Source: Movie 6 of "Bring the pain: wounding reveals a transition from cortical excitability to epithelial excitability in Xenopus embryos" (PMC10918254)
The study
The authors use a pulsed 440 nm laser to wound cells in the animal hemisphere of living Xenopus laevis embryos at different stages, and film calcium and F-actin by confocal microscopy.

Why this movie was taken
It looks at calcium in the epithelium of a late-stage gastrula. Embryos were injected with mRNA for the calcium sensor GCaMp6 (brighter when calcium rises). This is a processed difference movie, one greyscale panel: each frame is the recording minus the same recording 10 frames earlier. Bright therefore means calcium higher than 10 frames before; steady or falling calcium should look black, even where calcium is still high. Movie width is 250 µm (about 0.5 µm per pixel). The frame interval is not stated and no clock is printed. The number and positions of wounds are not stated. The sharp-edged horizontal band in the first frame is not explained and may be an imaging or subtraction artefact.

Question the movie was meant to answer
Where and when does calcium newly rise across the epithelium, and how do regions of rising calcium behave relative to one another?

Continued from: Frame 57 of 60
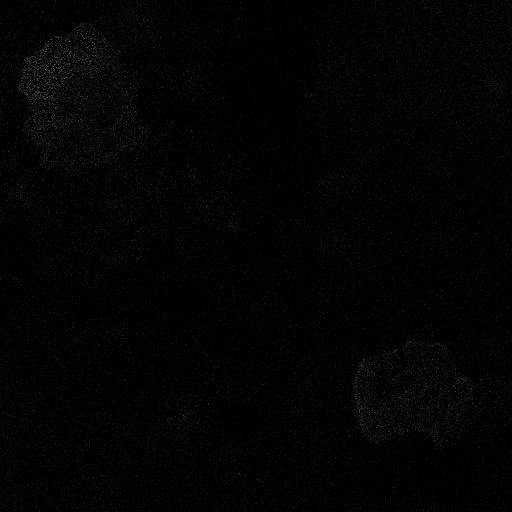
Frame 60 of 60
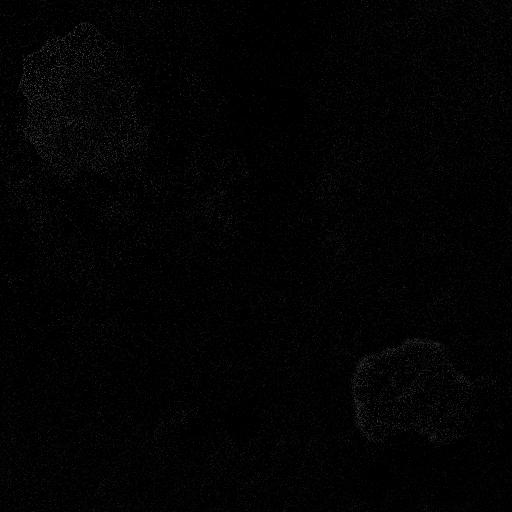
The wounded cells end the movie with their signal held rather than clearly rising. In the first wound the inside has dimmed gradually while the scalloped rim stands out more, so the interior is steady or starting to fall; a weak gain at the rim or its slight outward shift would look alike. In the second wound the once stronger side has faded to the level of the rest, leaving no measurable gain. Its outline has widened slightly, toward the former bridge and elsewhere, and neither wound closes inward, so there is still no sign of contraction.

The surrounding epithelium shows only faint, shifting flickers and launches no new wave. Its fall has almost ended. Around the first wound, the grain is close to that of tissue before wounding, which suggests that calcium there is near baseline, while the coarser grain beside the second wound suggests some remains. The original waves therefore met, merged and never visibly re-entered each other's territory, which favours mutual arrest.

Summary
The late-gastrula epithelium responds to two presumed laser wounds by relaying calcium from cell to cell, probably through IP3 and gap junctions or released ATP. Flash light precedes GCaMP6 rises at the first wound (frames 4–5) and at a second about 230 µm away (flash in frames 6–7, ring in frame 7). Cells join stepwise, dim then brighter. The first front jumps about 40 µm in one frame, then advances 14–17 and later 5–8 µm per frame, so its squared radius grows roughly in proportion to time, as a diffusing messenger's would. The fronts touch at frame 10 and the raised regions merge by frame 11. Dim recruits keep entering the quiet pockets until about frame 18, with a weak tail to frame 29.

Cells plateau in roughly the order they were recruited (frames 16–20), then lose calcium: around the first wound from about frame 20 and across the merged tissue by frames 24–29. The fall pauses around frames 34–40, when scattered cells gain weakly, then resumes around frames 43–50 and fades by frame 60. The wounded cells hold raised signal throughout. The falls are inferred from how little grain survives subtraction, but the companion single-wound movie shows the same decline directly.

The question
Largely answered. Calcium newly rises first around each wound (frames 5 and 7), then outward through whole cells until the two regions converge and merge (frames 9–11). Bridging cells never become brighter than their neighbours, so the signals show no visible summation. Neither wave visibly re-enters the other's territory: once the comparison frame follows contact, the tissue near each wound and the bridge are plateauing or falling, with no second band of rise. This favours mutual arrest (annihilation), probably through refractory stores or receptors. However, the fronts were already slowing, and sensor saturation could hide a second rise. Without a frame interval, speeds and times in seconds are unknown.

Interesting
First, the wound cores, dim early on, stand out late (frames 43–60) mainly because they hold their signal while neighbours fall. Only one side of the second core clearly gained, to about frame 43. A persistent calcium leak or returning sensor could explain this; I am fairly confident of the holding, unsure of its cause. A calcium-insensitive co-expressed fluorophore and a membrane-integrity dye would separate these.

Second, the calcium fall comes in two phases with a pause around frames 34–40, when about a tenth of the merged tissue regains signal in cell-sized patches. Renewed store release or entry could do this, so lasting refractoriness is unlikely if they are real. Confidence in the falls is good, in the patches low, because movement or refocusing could mimic them. Raw ratiometric z-stacks, with and without store-release or entry blockers, would test this.

Third, cells respond unequally: some farther from the second wound rise before nearer ones (frame 9), and one bridging cell stays dim among responders (frames 13–19). The pattern is fairly clear; ATP signalling, weak coupling or uneven sensor loading could explain it. Co-expressed reference fluorophore, apyrase and gap-junction blockers would distinguish them.

